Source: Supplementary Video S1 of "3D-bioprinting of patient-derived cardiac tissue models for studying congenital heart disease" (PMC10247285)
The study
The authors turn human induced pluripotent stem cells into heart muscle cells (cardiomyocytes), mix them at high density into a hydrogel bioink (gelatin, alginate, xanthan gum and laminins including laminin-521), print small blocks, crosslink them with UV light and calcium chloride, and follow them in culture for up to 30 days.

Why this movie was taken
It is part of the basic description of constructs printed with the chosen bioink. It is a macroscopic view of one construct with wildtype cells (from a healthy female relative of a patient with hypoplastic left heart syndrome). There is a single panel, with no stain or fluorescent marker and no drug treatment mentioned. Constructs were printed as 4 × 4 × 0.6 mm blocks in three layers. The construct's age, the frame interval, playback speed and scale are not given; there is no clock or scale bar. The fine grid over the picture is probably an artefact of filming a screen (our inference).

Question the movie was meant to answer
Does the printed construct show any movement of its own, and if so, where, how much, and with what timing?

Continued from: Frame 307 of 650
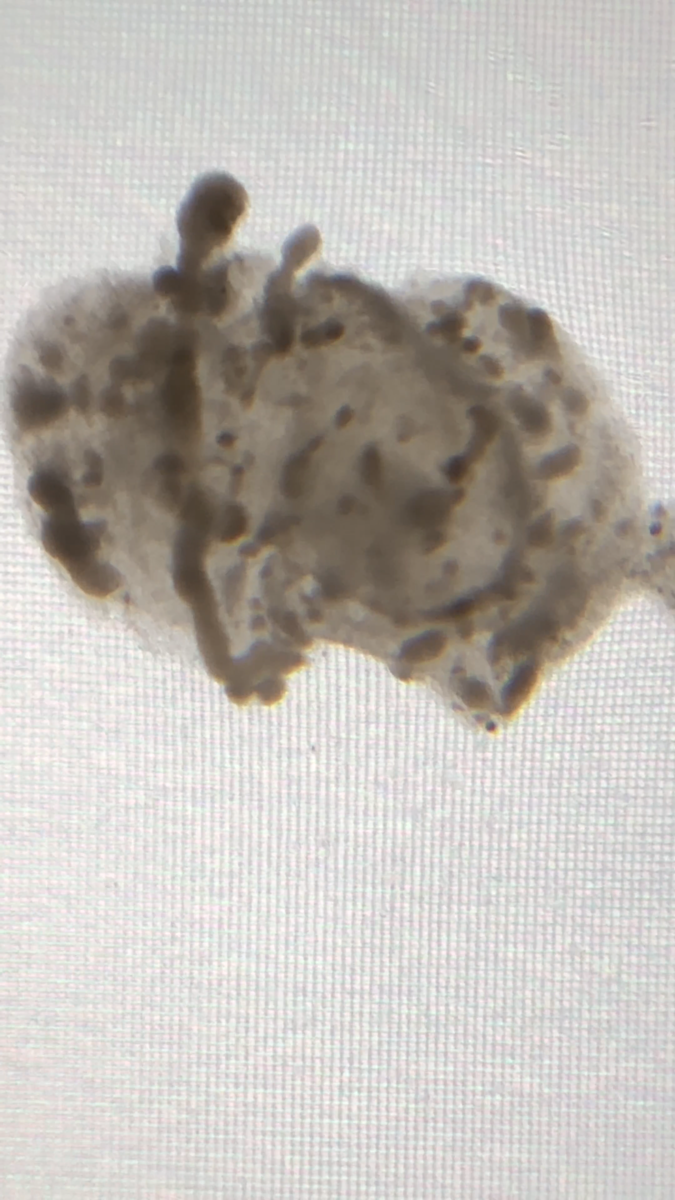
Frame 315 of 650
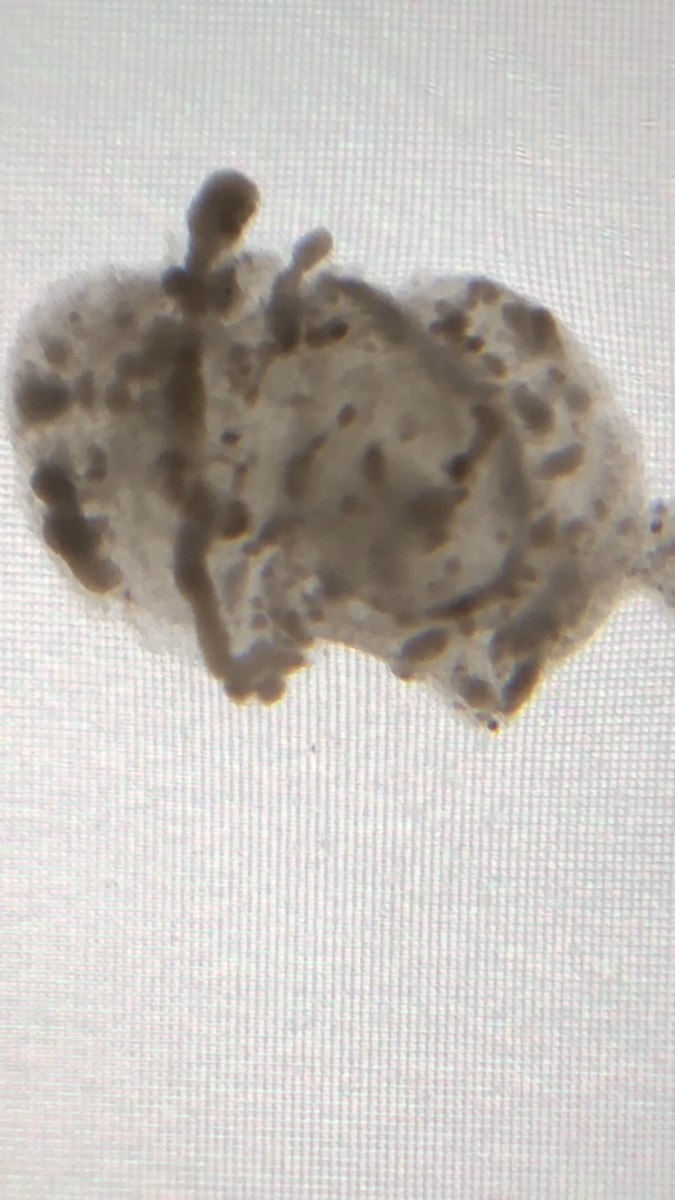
The third contraction around the knobs builds, confirming that the late movement in the last interval was a true beat onset. Both knobs keep leaning along the established path without yet holding still, so active shortening probably still exceeds the elastic resistance of the gel.

The large knob has now joined fully: its tip travels about as far as the small knob's, and most of its motion comes from its anchoring clumps, whereas the small knob again bends beyond its foot. Its early lag fits a heavier structure towed by deforming tissue, although delayed electrical activation remains possible. The near end of the curved cord shifts toward its farther part, so cardiomyocytes within it may be shortening, or it may be compressed by tissue around it.

The opposite margin starts moving toward the strand at almost the same time, which it did not do in the second beat. With two rhythms of different length, such coincidences are expected; they need not mean coupling. Clumps beyond the large knob rise and move inward, repeating the pivot, while the long cord's lower end has hardly moved.

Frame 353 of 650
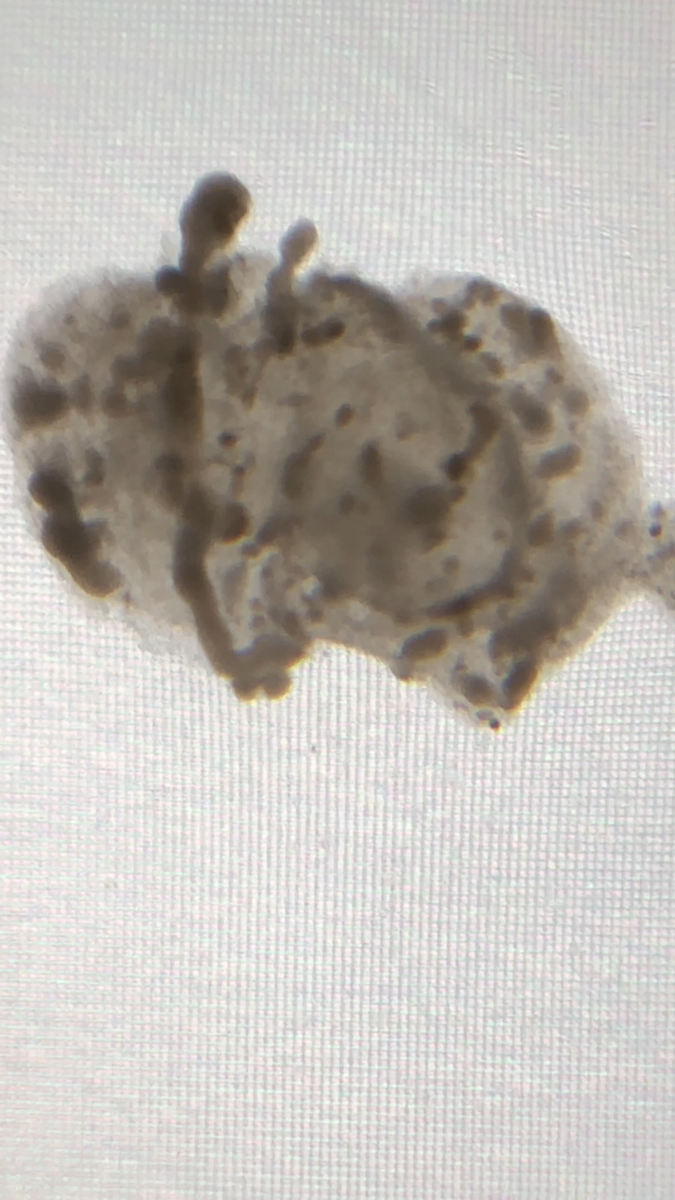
The third contraction peaks and gives way to relaxation, so the tissue around the knobs repeats the full sequence of shortening, hold and recoil. The large knob leans farther while the small knob reaches its limit first. The small knob's tip then rises and straightens before the large knob swings back. Both are still moving at the end.

The small knob's earlier straightening could mean its cells relax sooner, but its thin stalk may simply recoil with less load and drag. Clumps past the curved cord first shift toward the strand and then return, by about a sixth of the small knob's width. They are not fixed, so part of every lean is a displacement of the whole construct.

The opposite margin contracts in step with the knobs this time, peaking near frame 333. Its pointed corner starts shortening only then and is still short at the end. The long cord's lower end rises as far as about a fifth of the small knob's width and shortens most near frame 345, when the knobs are already halfway back. Even in this nearly synchronous beat, the regions relax at different times. Calcium clearance probably ends the force in each.

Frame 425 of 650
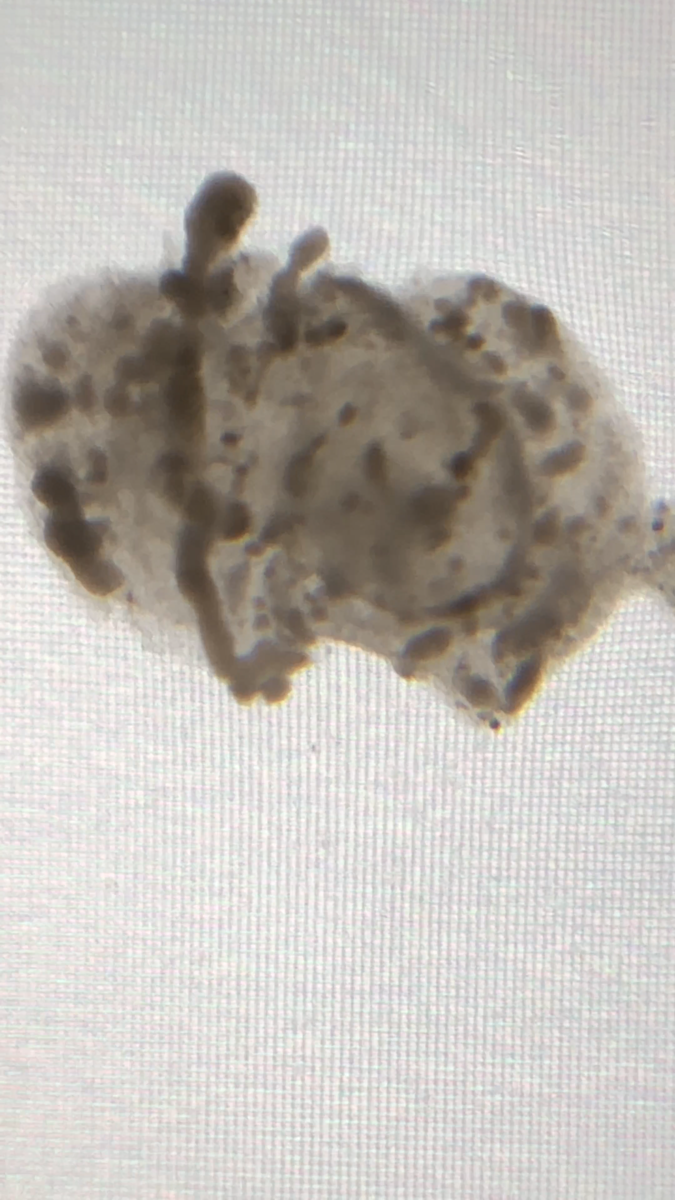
The tissue around the knobs completes its third relaxation and rests, and then the opposite margin beats shortly before the knobs contract a fourth time. The knobs' remaining recoil is over early. The pointed corner, still shortened, releases only later, by about frame 385, so again it relaxes on its own schedule.

From about frame 407 the opposite margin and the long cord's lower end slide toward the strand while the knobs are still; the margin beyond the large knob sags slightly, probably as the construct pivots. About eight frames later the knobs lean toward the curved cord. The small knob's tip swings and dips most, while its foot moves much less.

The knobs' onset comes about 112 frames after the third, against about 126 and 154 before, so their cycle has shortened over three beats. In iPSC-derived cardiomyocytes generally, faster diastolic depolarization would shorten the pause; voltage is not visible here. The opposite margin keeps a shorter cycle of roughly 85 to 115 frames. Its head start over the knobs therefore changes from beat to beat, which argues against one fixed wave passing from it to them.

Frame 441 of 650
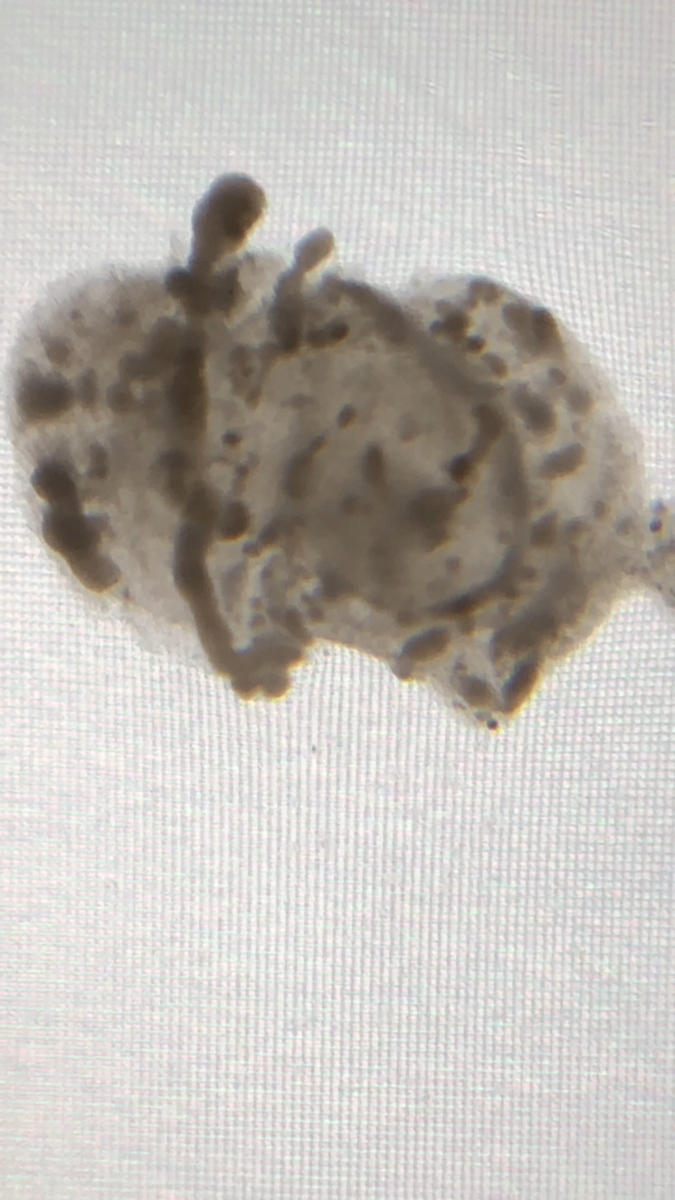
The fourth contraction around the knobs reaches its plateau, with shortening probably balanced by elastic gel, but clear relaxation has not begun. The small knob slows and stops first, while the large knob leans farther before nearly stopping, which fits a bulkier structure towed by slowly yielding tissue; later activation of its cells remains possible.

The balance of motion has changed since onset. The small knob's foot now advances about two-thirds as far as its tip, so deeper tissue is carrying it and the stalk bends less. The large knob's tip outruns its base, so it tilts as well as being carried.

Clumps beyond the large knob rise and shift inward while tissue past the curved cord moves little, so the construct pivots. The small knob's foot also closes on its neighbouring clump, which a rigid pivot cannot explain, so cardiomyocytes are probably shortening in or near that region.

The opposite margin has already passed its peak and slips back while the knobs are still fully pulled over. The long cord's lower end starts to rise, joining the knobs' beat late as before.

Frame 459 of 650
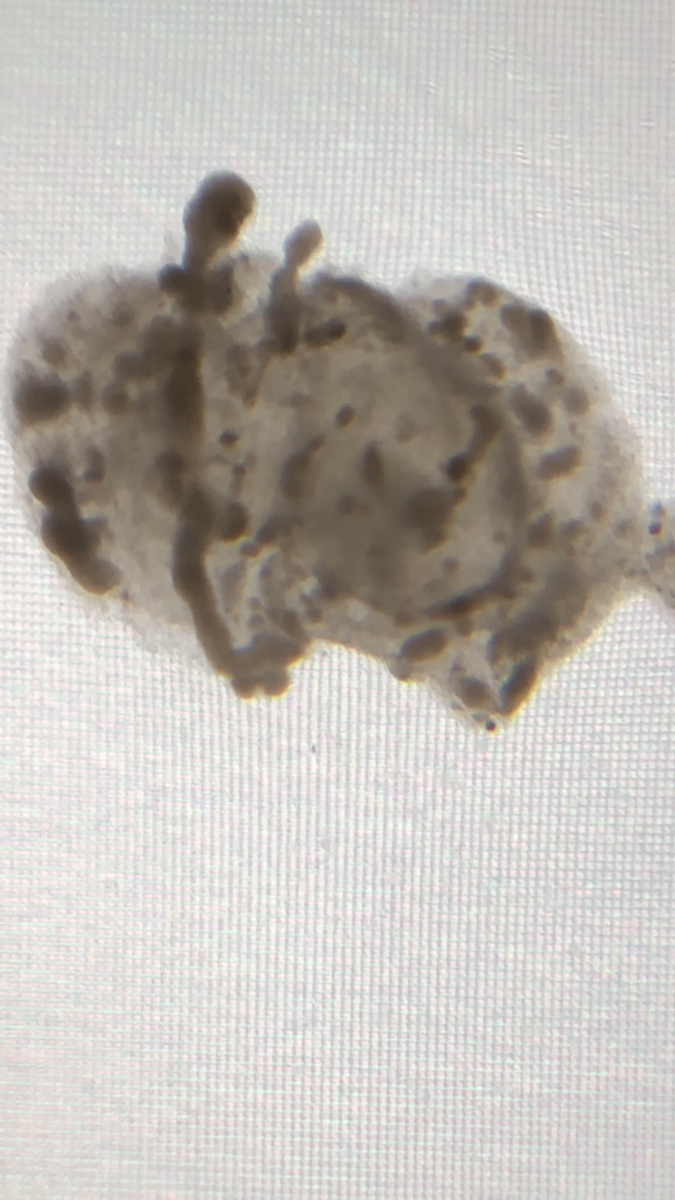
The fourth contraction holds briefly and then gives way to relaxation, so this beat too now has its recoil. The small knob's tip begins to rise and straighten first, while the large knob stays near its limit until about mid-interval before swinging back. Both are still moving at the end. This order matches the third beat, so it is probably a stable property of the tissue: either the small knob's cells release force sooner, or its slender stalk recoils against less load and drag.

The small knob's tip travels about three times as far as its foot, so the stalk is unbending. Displacement falls from the large knob's anchoring clumps, through the small knob's foot and its neighbouring clump, to the tissue past the curved cord. The gap beside the foot starts to reopen, which suggests lengthening as calcium is probably cleared and strained gel recoils.

The margin beyond the large knob lifts slightly farther before it settles outward and down. The long cord's lower end does not relax with the knobs: it keeps shortening until near frame 457, about 16 frames after the large knob's peak. The opposite margin has returned almost to rest.

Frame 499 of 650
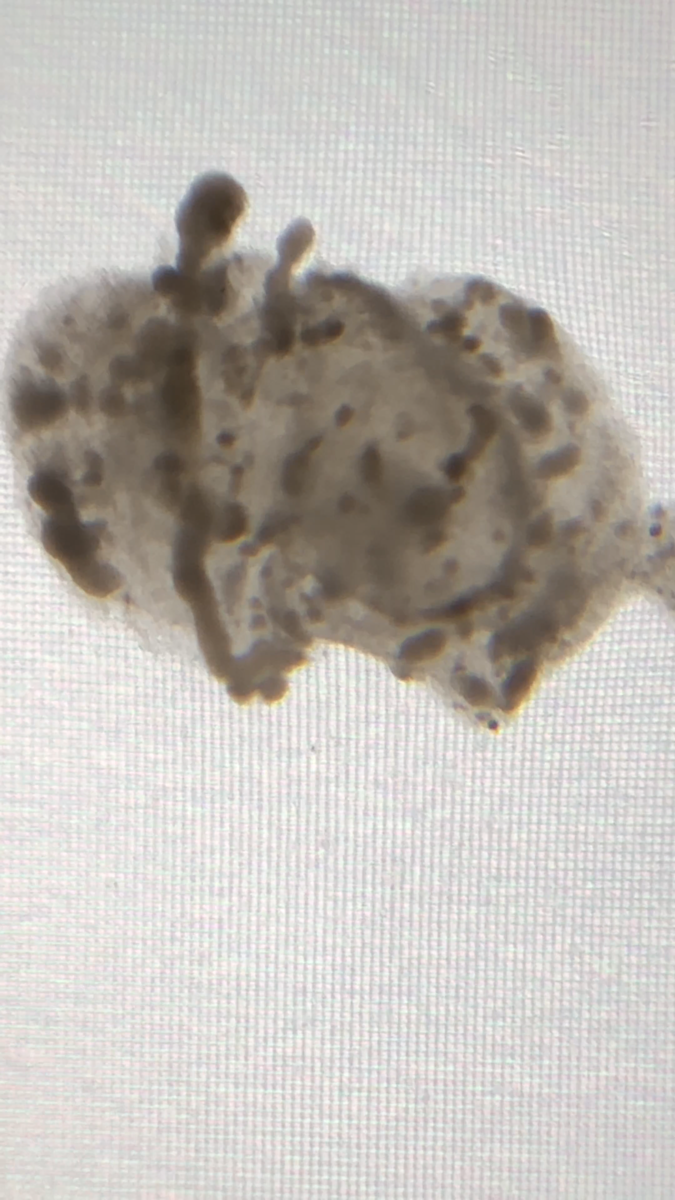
The tissue around the knobs completes its fourth relaxation and enters another diastole. Both knobs make most of their remaining swing early, slow to a stop by about a third of the interval, then stay still with no fifth contraction. Active force has probably faded as cardiomyocytes cleared calcium, leaving strained gel to finish the recoil against drag. The long cord's lower end sinks back alongside them, ending its delayed shortening.

The small knob's upper stalk moves nearly as far as its tip while its embedded foot moves much less, so the flexing lies mostly low down near the foot. The curved cord's near end retreats too, while clumps past it move less.

Near the end, from about frame 491, the pointed corner of the opposite margin draws in again on its inner tissue while the knobs rest. It did the same after the first beat, so this is a recurrent local contraction rather than part of the knobs' recoil. Its spacing is about 160 frames from the previous one, longer than the knobs' cycle, which suggests that the corner's cells follow their own rhythm. This quiet period cannot yet show whether the knobs' cycle is still shortening.

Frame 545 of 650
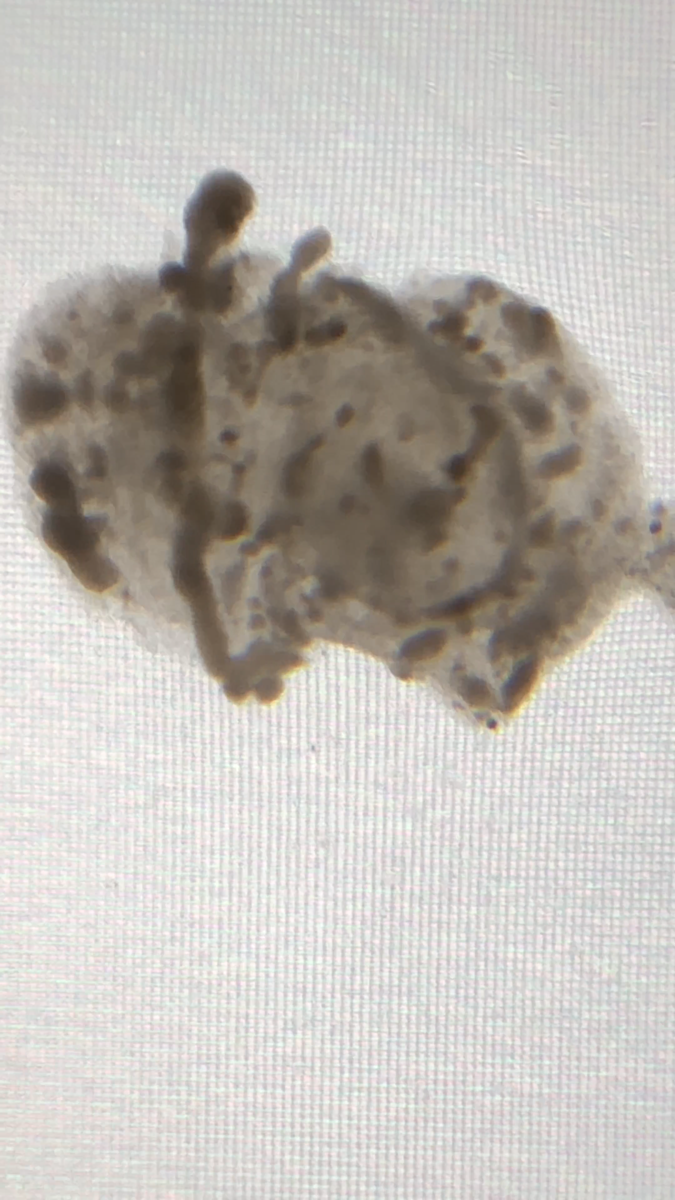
The opposite margin contracts while the knobs rest, and the knobs then begin their fifth beat as it relaxes. The pointed corner, already shortening, reaches its limit near frame 511. The clumps beside it and the long cord's lower end then slide toward the strand, peaking near frame 525 and returning by the end. The knobs stay still through this, and the margin beyond the large knob sags, probably because the pull at the strand turns the floating construct.

The small knob's tip leans toward the curved cord from about frame 533 while the large knob is still at rest, and the large knob joins soon after. This order fits either earlier activation near the small stalk or a slender stalk yielding first. The onset comes about 120 frames after the fourth, so the knobs' cycle has not shortened further; about 110 to 125 frames fits their later beats.

The small knob's tip travels far beyond its foot, whereas most of the large knob's travel is shared by its anchoring clumps. The margin beyond it now lifts. The long cord's lower end moves away from the strand, mainly because its earlier pull is being released while the knob side contracts.

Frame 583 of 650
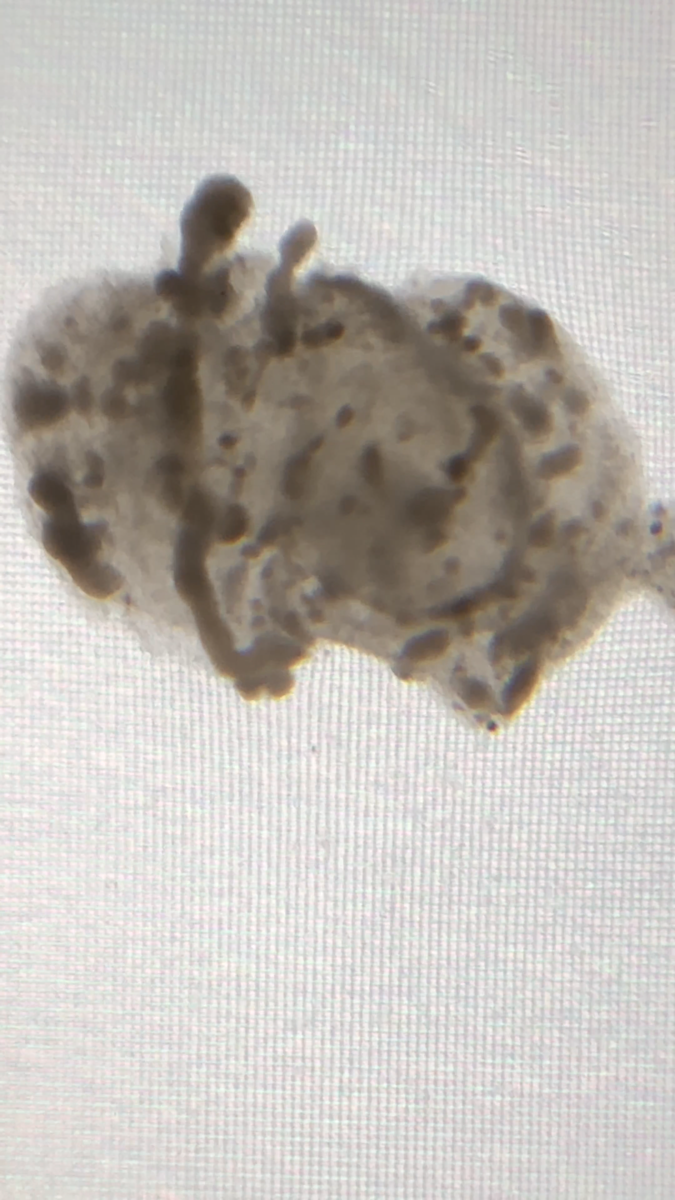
The fifth contraction around the knobs peaks and turns into relaxation, so five beats have now followed the same path. The small knob reaches its limit first while the large knob leans farther. The small knob then straightens and rises while the large one is still near its peak, and the large knob swings back later. Both are still returning at the end. With the same order as in the third and fourth beats, a fixed mechanical or activation difference between the knobs is more likely than chance.

The small knob's tip recoils far beyond its foot, whereas the large knob returns with its anchoring clumps. The curved cord's near end retreats and the margin beyond the large knob sinks after its largest lift so far.

The long cord's lower part is first stretched slightly, as the knob side pulls away from it, and then shortens strongly, still pulling at the end when the knobs have mostly returned. Stretch followed by late shortening suggests its cells contract after those near the knobs rather than being passively towed with them. The opposite margin also starts another movement toward the strand, only about 75 frames after its last.

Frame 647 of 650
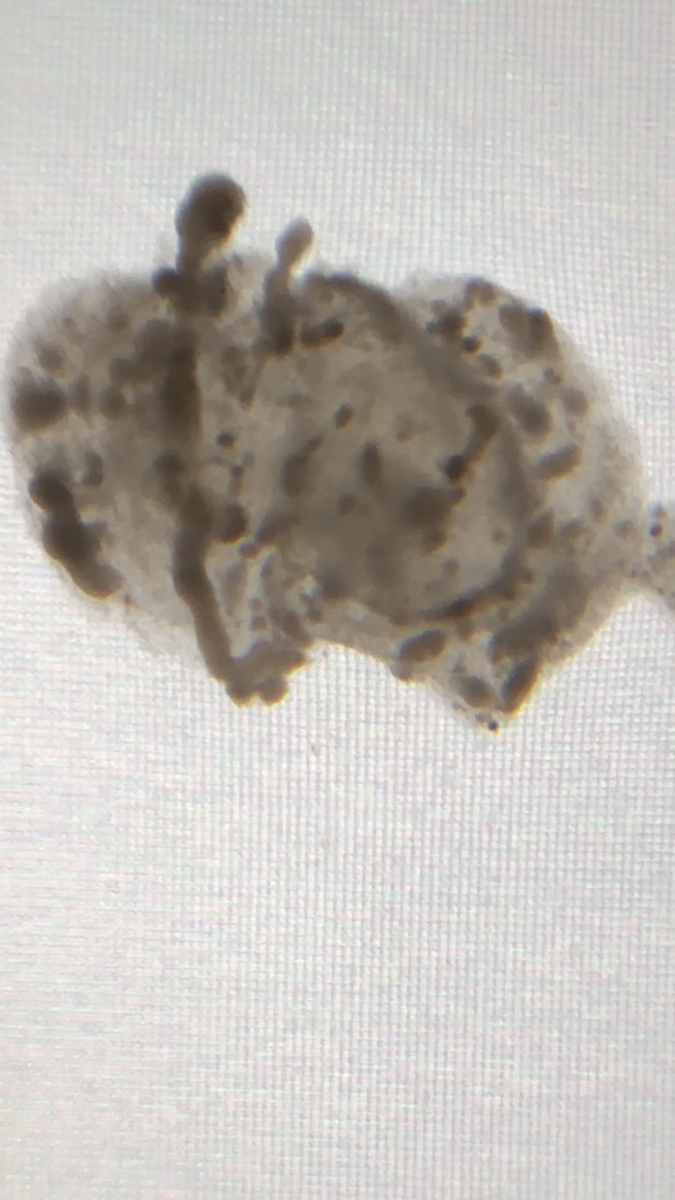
The tissue around the knobs completes its fifth relaxation and returns to diastole, while the opposite margin finishes one more beat. Both knobs make most of their remaining recoil early, the large knob moving farther, then stay nearly still. In cardiomyocytes generally, falling calcium ends crossbridge force; here strained gel probably finishes the return.

The opposite margin moves toward the strand until about frame 600 and is back by about frame 625, its seventh such movement against five knob beats. Its average cycle is near 95 frames, compared with about 128 for the knobs, so the two regions drift in and out of phase. The long cord's lower end reaches its greatest shortening early, then sinks back; it has followed every knob beat one for one, always late.

In the last few frames the pointed corner starts to draw in again, probably its fifth contraction. From the knobs' spacing, their next beat would fall at about the end of the movie or later, so this pause does not show that their beating has stopped. Actual rate, force and electrical coupling remain unknown.

